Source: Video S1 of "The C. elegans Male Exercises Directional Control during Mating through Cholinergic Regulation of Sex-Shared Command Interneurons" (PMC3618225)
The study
The authors use laser killing of single neurons, light-activated channels and receptor mutants to ask which nerve cells control a male's movement when he contacts a mate. They score how he responds to contact, his speed along the hermaphrodite and how often tail contact is lost.

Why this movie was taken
It is the control (wild type) reference for males with neurons killed. In these assays a virgin 1-day-old adult male is put on a small bacterial lawn with five virgin 1-day-old adult hermaphrodites, made sluggish by an unc-64 mutation (mean length of unc-64; lite-1 partners 1044 µm). The male senses the mate with sensory rays on his tail and searches her surface for the vulva. Greyscale transmitted-light view, one panel, no fluorescent marker visible. The yellow clock runs from about 1.1 to 21.7 s; no scale bar is visible. An overlaid label, 'Vulva Location', appears in the last frame. The caption does not say which worm is which, or whether this male was mock-operated.

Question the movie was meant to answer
How does a control male move and hold his body relative to a hermaphrodite during a mating encounter, and in which direction does he travel?

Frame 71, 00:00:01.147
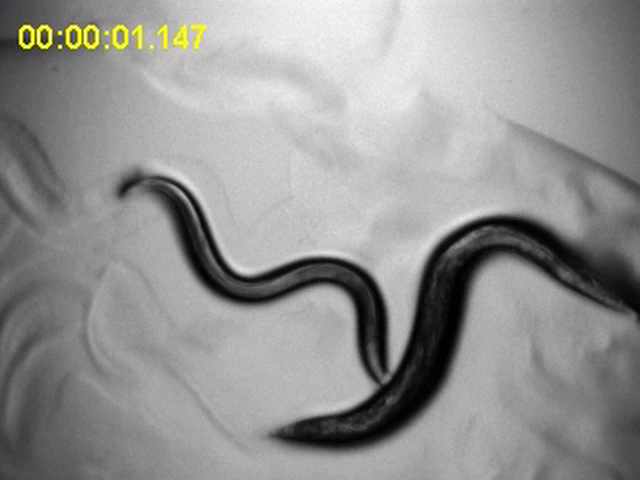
The system is a mating pair of C. elegans, and the behaviour under study is a sensorimotor loop run mainly from the male's tail. From other work, ray sensory neurons in the tail fan detect the mate's cuticle. Their signals pass through male-specific circuits to the command interneurons and motor neurons, so the male stops going forward, presses his ventral tail against her and backs along her until hook and other vulva-sensing neurons signal the vulva. This control shows that loop intact, so it sets the reference for direction, posture and steadiness of contact when single neurons are killed.

The slimmer worm is probably the male and the thicker one the hermaphrodite, whose unc-64 mutation impairs neurotransmitter release and leaves her sluggish. His body carries the alternating dorsal and ventral bends of ordinary crawling. The tapered end meeting her flank is probably his head, since the far end is darker and hooked, as expected of a curled male tail, though the fan and rays are not resolved. If so, the pair is touching but his rays have not yet reached her, and tail-driven scanning has not begun. One frame cannot show his direction of travel, and her vulva cannot be made out.

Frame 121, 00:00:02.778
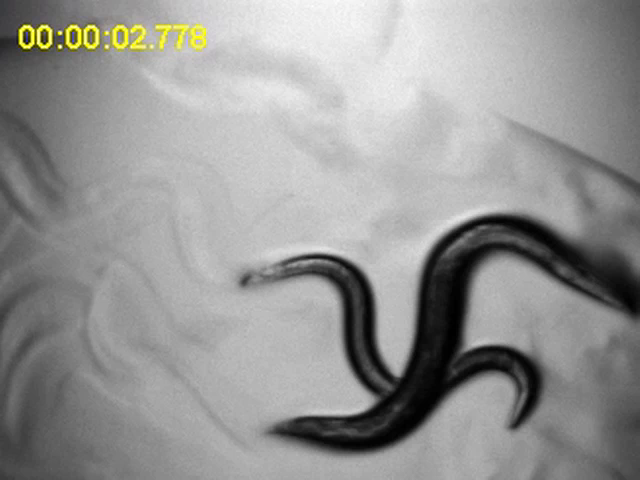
The male is probably crawling forward, and touching the mate with his leading end does not stop him. That tapered end slides across her flank, probably beneath her since her outline stays unbroken. It comes out on her far side and then bends sharply round as he advances nearly half a body length in 1.6 s. His bends stay almost fixed on the agar while his body slides through them, and his trailing end follows the path already laid down. That fits forward crawling, in which body-wall muscle waves run from head to tail. A reversing worm also retraces its bends, however, so calling the leading end the head still rests on its taper.

The earlier hooked tail was probably a bend of the crawling wave rather than a mating curl, because most of that end straightens as it follows the track. The dark tip fits a male tail. His rays have still not reached her, so the tail-driven switch to backing probably has not been triggered. She hardly moves, as expected of an unc-64 mutant.

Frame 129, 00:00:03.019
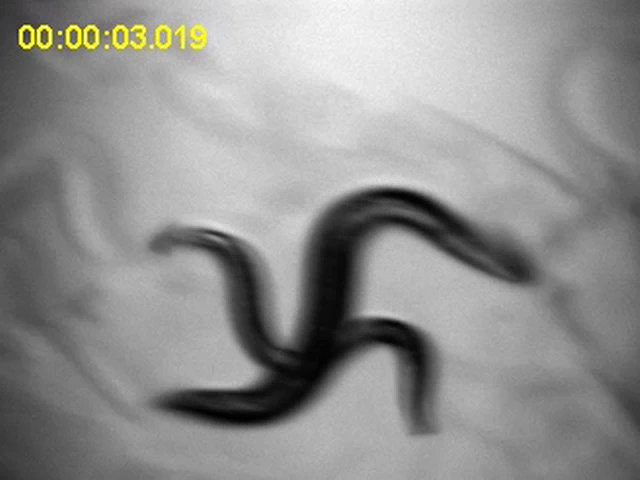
The male keeps crawling past his mate without slowing or reversing, so contact along his body still does not halt him. The stage shift smears the image, so his progress is best judged against her nearly motionless body. Relative to her, his leading end gains about 7% of his body length in 0.24 s, the same pace as before, while his trailing end draws closer to her along its existing bend. His sharply hooked leading end opens into a straighter reach away from her, probably as muscles at that end relax on one side and start the next bend.

The end in front is still probably his head, so his tail rays have yet to reach her, and the trigger for backing has probably not arrived.

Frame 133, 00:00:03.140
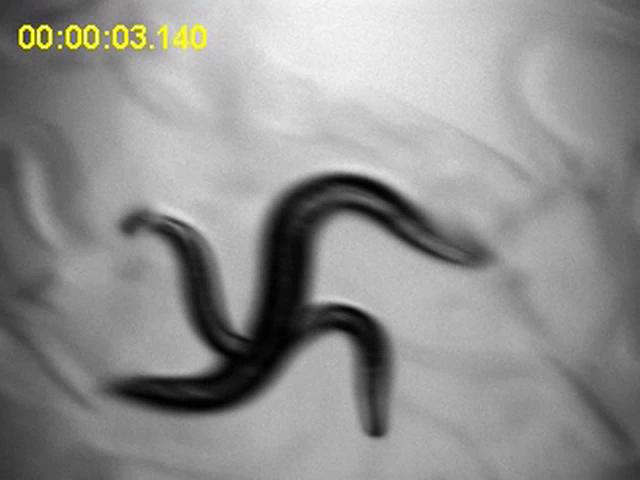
The male keeps crawling forward at an unchanged pace, so contact between his midbody and the mate still does not trigger the mating response. Measured against her nearly still body, his leading end gains about 4% of his length in 0.12 s while his tail is drawn toward her by a similar amount. If she is near the mean length for these partners, that is roughly a quarter of a millimetre per second. Both ends advance together through nearly fixed bends, as expected when body-wall muscle waves push against the agar, and his leading end simply extends its straight reach.

With less smear, that leading end looks rounded and tapered, which fits a head. The trailing tip is dark and turned into a small hook, which could be a ventral tail curl or part of the crawling wave. That tip is still clear of her, so his rays have probably not detected her.

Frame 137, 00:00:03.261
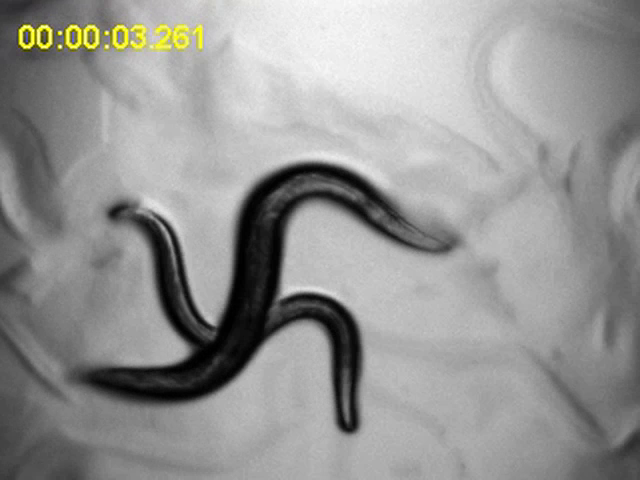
The male is still crawling forward with his midbody across the mate, so the switch to backing has not visibly come. Measured against her nearly still body, his leading end gains only about 2% of his length in 0.12 s, while his trailing end is drawn toward her by roughly 4%. That difference is close to the error left by the earlier smear, so it is not evidence that he is slowing. The bend beyond her stays put as his body slides through it, as expected if body-wall muscle waves are still driving him ahead.

The steadier view shows her outline running unbroken across him, which supports his passing beneath her. One of her ends is pale and tapered, probably the head with its pharynx, and the other is dark and pointed, probably the tail. If so, he crosses her posterior half. His dark, bent tip remains off her, so his rays have probably not yet made contact.

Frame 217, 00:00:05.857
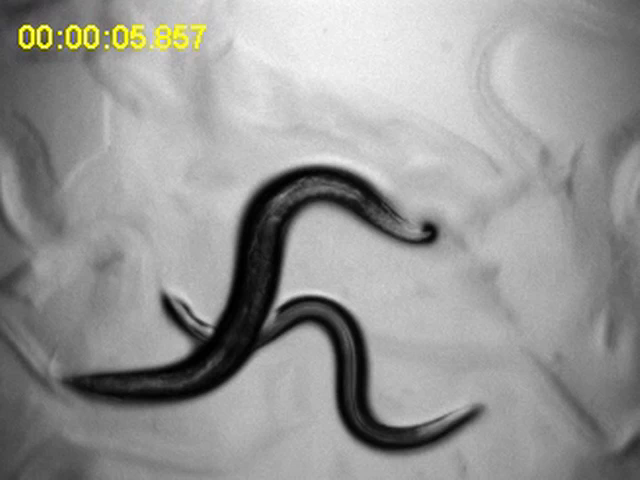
The male switches from crawling forward to backing just as his tail reaches his mate's flank. He advances until about 5.3 s, new bends starting at his leading end and swinging from side to side, which supports calling it the head. His tail's advance stalls near her from about 4.6 s, resumes, and brings the tip to the edge of her body at about 5.3 s. Within about 0.1 s the tip begins to slide out again, while his head is still swinging sideways. By 5.857 s he has backed roughly 13% of his length, his head withdrawing and his tail sliding back out past her.

The timing fits ray contact driving the command interneurons from forward to backward crawling, with muscle waves now running tail to head. The rays and the touch itself are unresolved, so a spontaneous reversal remains possible. So far he backs along his old track, still crossing her, and his tail is not yet scanning her surface.

Her trunk barely moves, but her pale tip curls tightly from about 5 s, probably a head bend showing that unc-64 has left her sluggish rather than paralysed.

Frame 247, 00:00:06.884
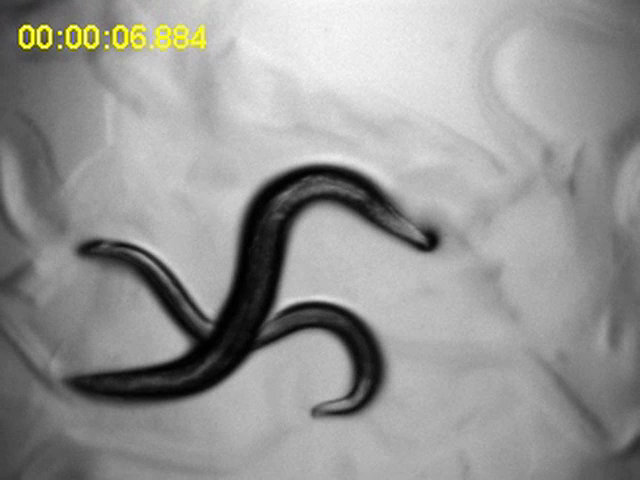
The male ends his reversal, bends his head deeply and probably begins crawling forward again. He backs about another 30% of his body length by about 6.5 s, bringing the whole reversal to somewhat over 40%. His head withdraws through the existing bends, while his tail leaves its old track for a straighter path, his trunk still crossing his mate. That carries his tail well clear of her, so he is not scanning. Backward progress then fades, his head folds into a tight curl toward her posterior half, and by 6.884 s his tail has crept back toward her by a few percent of his length.

The reversal has therefore not become sustained mating backing, although brief tail contact could still have prompted it.

In freely crawling worms, backing followed by a deep, often ventral bend is a common way to reorient: the command interneurons return to forward drive while head and neck muscles contract strongly on one side. Here it could bring him back to a mate he has just lost from his tail. Her trunk stays put, and her curled tip opens only slightly.

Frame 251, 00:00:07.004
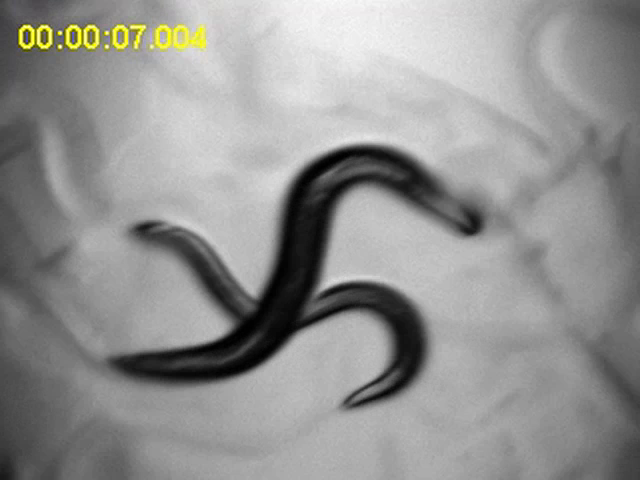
The male is now crawling forward again, which makes the end of his reversal firmer. Measured against his mate's nearly still trunk, his head gains about 4% of his body length in 0.12 s and his tail is drawn roughly 2% toward her. His deep bend stays in place on the agar as his body slides through it, as expected once command interneurons favour forward drive and muscle waves again run from head to tail.

His head also swings outward from its tight curl into a straighter reach, probably as neck muscles on the inner side of the bend relax and the next crawling bend begins. That still leaves him partly turned back on himself, but the reach now points slightly past her posterior half rather than straight at it, so a deliberate return to her remains a guess.

His trunk still crosses hers and his tail stays clear, so he is not scanning with his rays. Her head end looks a little straighter, although stage motion blurs it.

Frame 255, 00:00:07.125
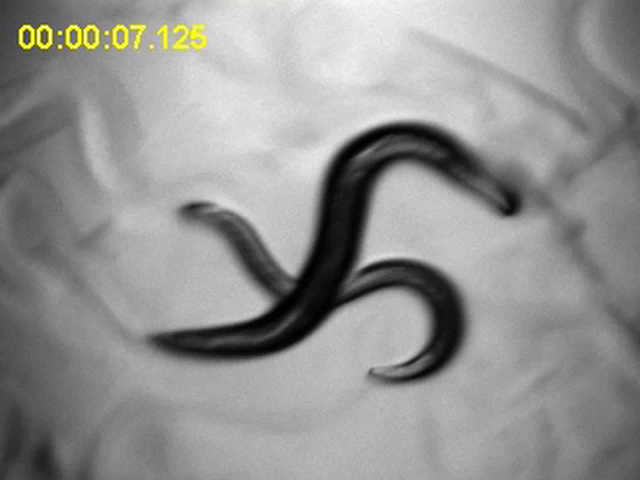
The male keeps crawling forward slowly while curling his head back toward his mate, so he is steering a turn. Relative to her nearly still trunk, his head tip moves about 4-5% of his body length in 0.12 s, much of it a sideways swing toward the inside of the bend. His tail is drawn only 1-2% toward her, and the bend behind his head stays fixed as his body slides through it. Head and neck muscles on the inner side are probably contracting again while body-wall waves supply modest forward drive.

Correction: the outward reach I read as the start of the next crawling bend now looks like a brief head swing, because the curl has resumed the same way.

His head again points roughly at her posterior half, which makes a return to her more plausible, though an ordinary post-reversal turn would look the same. His tail remains clear of her, so his rays are not scanning, and her posture is essentially unchanged.

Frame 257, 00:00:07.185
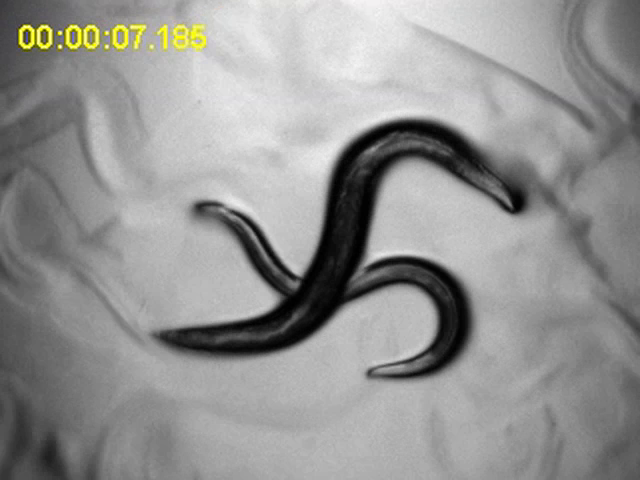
The male is still crawling forward into his turn, and no phase of the behaviour changes in this 0.06 s. Relative to his mate's nearly still trunk, his head tip and his tail each advance about 2% of his body length, while the deep bend behind his head keeps its place. Head and tail moving together by similar amounts supports real forward crawling, with body-wall muscle waves probably running head to tail, rather than a head swing alone. The sharper focus makes so small a step approximate.

His head tip now lies slightly straighter than in the last curl, probably a small relaxation of the neck muscles on the inner side. It is too slight to show that the turn has ended or where he is steering.

His trunk still passes under her posterior half and his tail stays clear on the far side, so his rays are not scanning. She holds her posture, as expected of a sluggish unc-64 partner.

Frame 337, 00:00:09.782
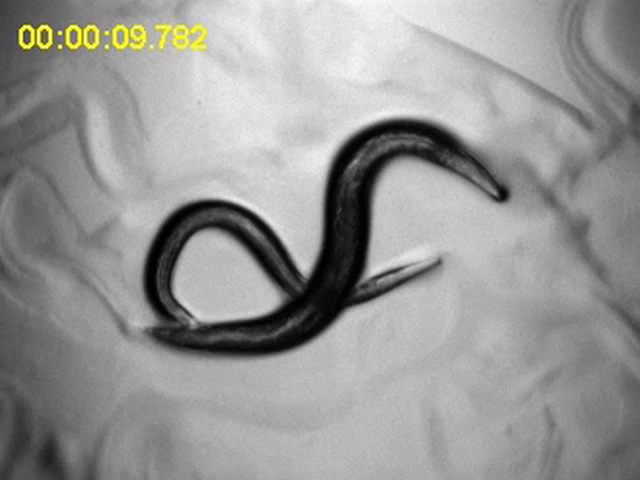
The male backs again, and this time backing brings his tail onto his mate. Until about 8.1 s he still creeps forward, his head swinging outward and ending the turn. He then reverses by roughly 40% of his body length in a little over a second, his head retracing its track while his tail leads and bends into a loop. By about 9.2 s the tail tip meets her close to her own tail, and his backing slows several-fold without quite stopping. The tip hooks round against her flank and has slid about 5% of his length headward along her between 9.42 and 9.782 s.

The loop fits ventral tail muscles contracting while command interneurons drive backward crawling. This is posture that would press the rays against her, though they are unresolved. He began backing before this contact, so it cannot have triggered the reversal; contact along his trunk or a spontaneous switch remains possible. The abrupt slowing may be his response to touching her, as the tail settles into position.

The head turn that might have returned him to her was abandoned; he returned tail-first.

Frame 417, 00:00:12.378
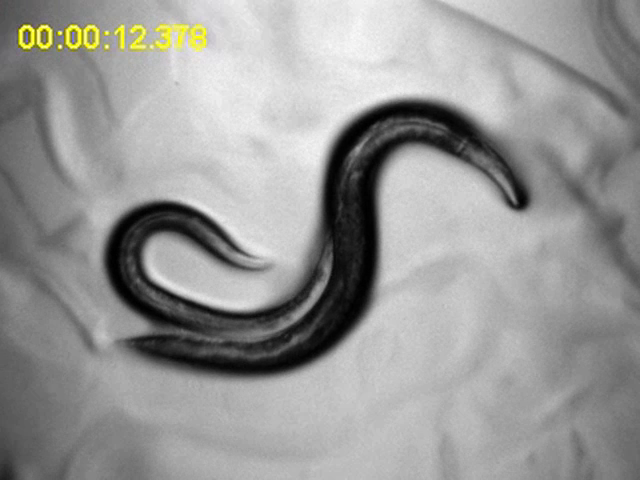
The male now backs along his mate with his tail pressed to her side, so contact-driven scanning is visible. The slow slide that followed first contact speeds up from about 10.1 s, and his tail leads along the concave side of her posterior, moving headward from near her tail to roughly mid-body by 12.378 s, about 40% of her length. His head slides backward from beneath her and comes free by about 11.1 s, so the pair no longer cross. That withdrawal is fastest from about 10.1 to 11.1 s, then slows.

The authors label this a contact response, which supports the sex and tail assignments. Ray input is probably sustaining backward command drive, while ventral tail muscles keep the tail against her. His posterior body moulds to her curve without a visible gap, although rays and neural activity remain unseen. She holds her overall posture, giving him a steady surface.

Mid-body is where a vulva usually lies, but hers is unresolved.

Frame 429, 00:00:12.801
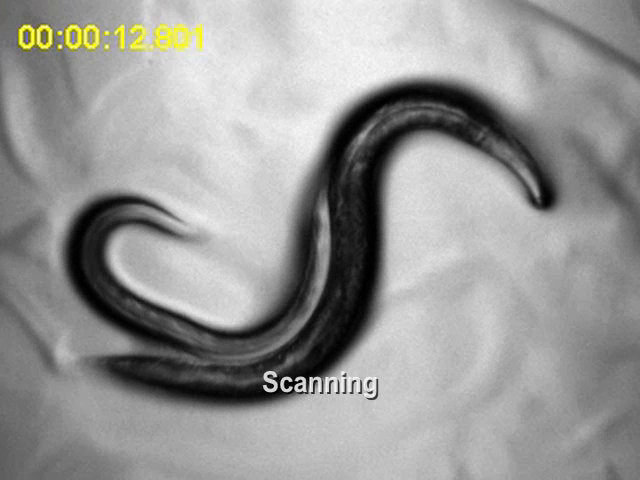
The male keeps scanning: he backs along his mate tail-first without stopping, and the authors now label this phase "Scanning". Allowing for the image being enlarged by roughly a tenth over this interval, his head withdraws by about a tenth of his body length in 0.42 s. His posterior extends farther headward along her flank, so his tail, whose tip is hard to separate from her edge, now probably lies somewhat past her mid-body. The apparent opening of her posture comes mostly from the enlargement.

His posterior has followed her from the inside of one bend toward the outside of the next with no visible gap. Ventral tail muscles are probably adjusting his curl to her shape while ray input sustains backward command drive.

Vulvae usually lie near mid-body on the ventral side, so passing that level without pausing suggests that he is on her dorsal or lateral surface, or that he missed the vulva. Her ventral side cannot be identified here.

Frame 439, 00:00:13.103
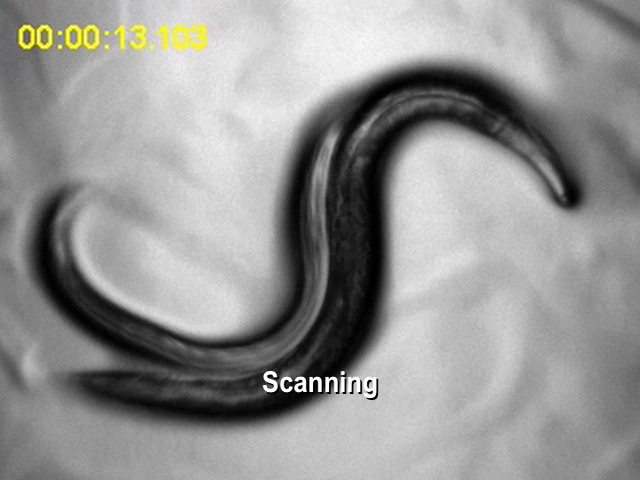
The male is still scanning, backing steadily along his mate toward her head with no stop or turn. After allowing for another enlargement of about a tenth, his head withdraws by roughly a tenth of his body length in 0.30 s. The bend behind it stays fixed on the agar as his body slides through, so he is crawling backward, probably driven by tail-to-head muscle waves, and not just uncurling. His head tip blurs, perhaps lifting out of focus, so the distance is approximate.

His posterior advances onto the outside of her next bend with no visible gap, its end probably about two-thirds of the way from her tail to her head. Ray input and ventral tail muscles probably maintain this contact while he follows the reversed curve.

A mark about 13% of her length behind her pale tip fits the pharyngeal terminal bulb, strengthening its identification as her head. She holds her posture. He is well past the usual vulva level without pausing, so he is probably not on her ventral surface.

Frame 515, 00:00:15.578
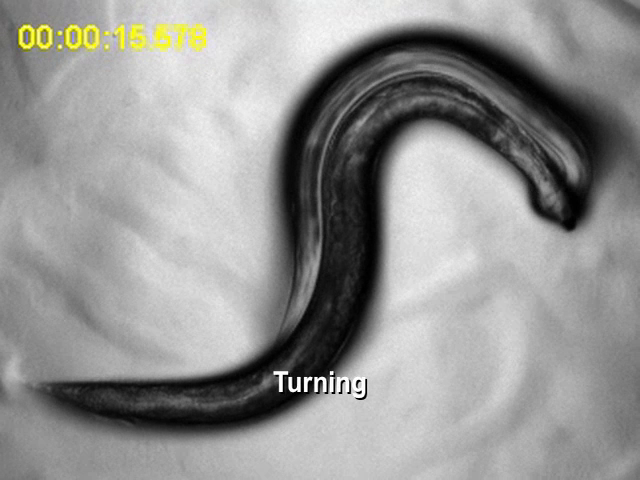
The male has scanned to the end of his mate and is now turning his tail around her head. He backs along the outside of her anterior bend without a visible gap, reaching the level of her head tip by about 14.7 s. His own head slides back along her flank by roughly 15% of his body length in 0.36 s around 14.1 s, then only about 4% in a similar time once his tail nears her end, so backing slows without stopping.

By 15.578 s a rounded bulge appears on the opposite side of her head, most likely his ventrally curled tail coming round her tip; the authors label this "Turning". In other work, males make this tight curl by contracting posterior ventral muscles, with ray input and serotonin-releasing CP motor neurons helping time it. Probably the same circuit acts here.

The turn gives him her unsearched side, which fits a vulva missing from the first. She holds still.

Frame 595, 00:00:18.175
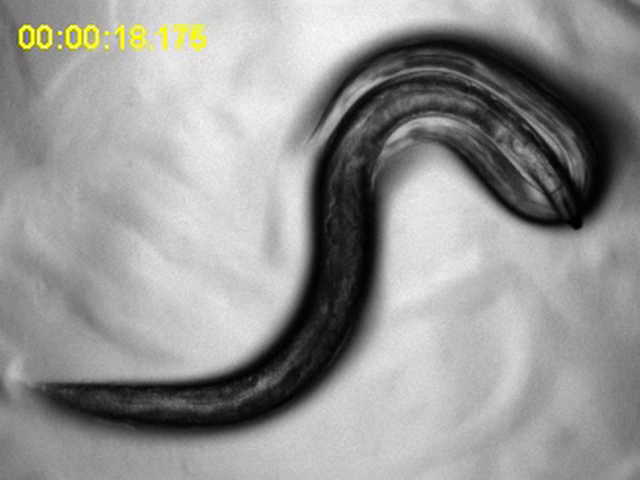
The male completes his turn around his mate's head and resumes scanning on the side he had not searched. The bulge seen earlier lengthens into his posterior body lying along the concave side of her anterior, confirming it as his tail. The turn comes in two moves: his tail swings round until about 16.3 s, he nearly stalls for about 0.7 s, and from about 17.1 s he backs again, settling by 17.3 s into a steady pace near 15% of his body length per second. By 18.175 s the probable tail end is a little over a third of her length from her head, travelling tailward, while his own head withdraws along her other flank.

The hairpin stays at her head tip while his body slides through it. Ventral contraction that began in his tail is therefore probably being passed toward his head as backward crawling continues, while the tail opens into a flatter press against her. The stall may reflect the mechanical cost of the hairpin, or a motor programme that settles the tail on the new side before sustained backing resumes.

His head tip blurs and leaves her flank from about 16.4 s, but his posterior keeps contact, as ray-guided scanning requires. Her vulva, unresolved here, should lie ahead if this is her ventral side.

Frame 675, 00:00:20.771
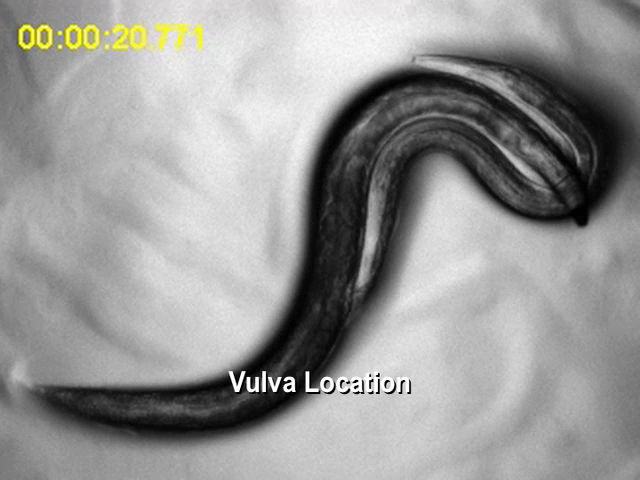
The male stops abruptly with his tail at his mate's mid-body, the step the authors label "Vulva Location". He backs at a nearly steady pace until about 19.6 s, then halts within about 0.1 s, and until 20.771 s his head and tail shift by no more than about 1-2% of his length. His tail end rests roughly 55% of the way from her head, where a vulva normally lies, and his posterior still moulds to her flank.

In other work, hook neurons HOA and HOB and the postcloacal sensilla sense the vulva and halt backing, while cholinergic outputs hold the tail there and start rhythmic spicule prodding (PMC9802279, PMC3499252). Probably the vulval signal is now overriding ray-sustained backward drive here, and so sharp a stop fits a local signal better than a gradual loss of drive. His posture survives the halt, so the ventral muscles probably stay contracted as locomotion stops. Spicules, hook and vulva are unresolved, so prodding or insertion cannot be claimed.

He passed mid-body on her other side without stopping, which supports that side being dorsal or lateral and makes a random pause less likely. Her trunk remains still, but from about 19.7 s her head tip begins to emerge past his hairpin.

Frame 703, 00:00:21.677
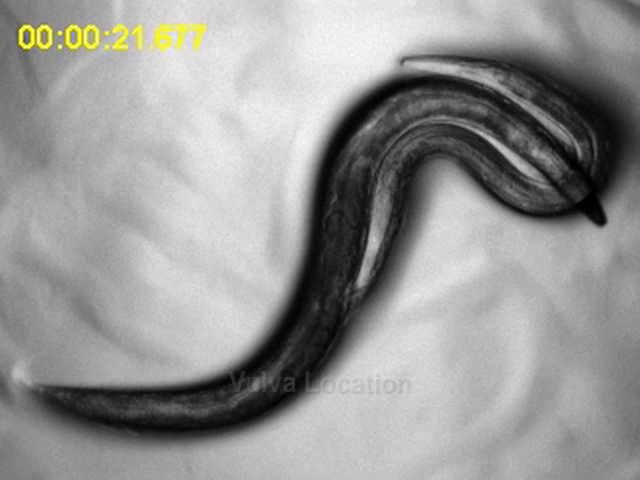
The male holds his tail at the presumed vulva and does not resume backing. The tail end stays beside her mid-body throughout, extending the halt to roughly 2 s. A hold this long favours vulva detection over a brief pause, and probably reflects hook and postcloacal signals suppressing backward drive while ventral muscles keep his posterior moulded to her flank. His head creeps forward by about 2% of his length, mostly early, while his tail stays put. That is probably postural slack rather than renewed crawling.

The hermaphrodite is not quite still: her head pushes farther out past his hairpin, by another 2-3% of her length, while her tail stays in place, as if her anterior bend relaxes slightly. His hold survives this small disturbance.

Spicule prodding or insertion cannot be seen. In this one control encounter, the visible sequence is tail contact, backing headward along her first side, a turn around her head, backing tailward along the other, and a stop near mid-body.

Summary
Mating in this male links tail touch to whole-body movement. From other work, ray neurons detect the mate, command interneurons switch the body to backward crawling, ventral muscles press the tail against her, and hook and postcloacal neurons halt him at the vulva (PMC3499252, PMC9802279). None of that neural activity is visible here.

The male first crawled forward, probably beneath his mate (1.1-5.3 s). As his tail tip reached her flank he reversed by somewhat over 40% of his length without scanning (to about 6.5 s), then began a forward turn that he abandoned. From about 8.1 s he reversed again, and his looped tail met her near her tail at about 9.2 s. He slowed sharply, then sped up from about 10.1 s and backed headward along her first side, freeing his trunk by 11.1 s. His tail reached her head by 14.7 s and appeared on the other side by 15.6 s. It stalled there from about 16.3 to 17.0 s, then travelled tailward at a steady pace. He stopped abruptly near her mid-body at about 19.6-19.7 s and stayed for the last 2 s. Her trunk remained almost still, though her head tip curled and, near the end, pushed out past his body.

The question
During contact-based mating, this male travels backward, tail first, with his posterior moulded to his mate. He goes headward along one side, around her head, then tailward along the other. The frames at 12.378, 12.801 and 13.103 s show backing, those at 15.578 and 18.175 s show the turn, and those at 20.771 and 21.677 s show the halt. Before tail contact he alternated forward crawling with two reversals.

The movie answers direction and overall posture clearly for one encounter. It answers tail apposition only partly, because rays, hook, spicules and vulva are unresolved. It cannot show how variable controls are or which neurons are responsible.

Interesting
1. Head and trunk contact did not stop forward crawling at 2.8-3.3 s. The first reversal began within about 0.1 s of his tail tip reaching her flank at 5.3 s, yet it carried the tail away from her; the 8.1 s reversal began before visible tail contact but led to scanning. Brief tail contact may start backing, while sustained mating drive needs the tail to stay on her. Moderately sure for this male; compare reversal rates on and off mates, and after ray ablation.

2. His tail passed mid-body without pausing on the first side but stopped there within about 0.1 s on the second. This suggests local vulval detection rather than measurement of distance. Fairly sure of the behaviour, less of the cause; repeat with vulvaless mates, marked vulvae or HOA/HOB ablation.

3. The turn was made in two moves, with a stall of about 0.7 s just after the tail came round, and his moulded posture outlasted the final halt. Turning may have a mechanical cost or its own programme, and posture may be controlled separately from locomotion. Tentative; image calcium in command interneurons and ventral muscles, and vary mate thickness.

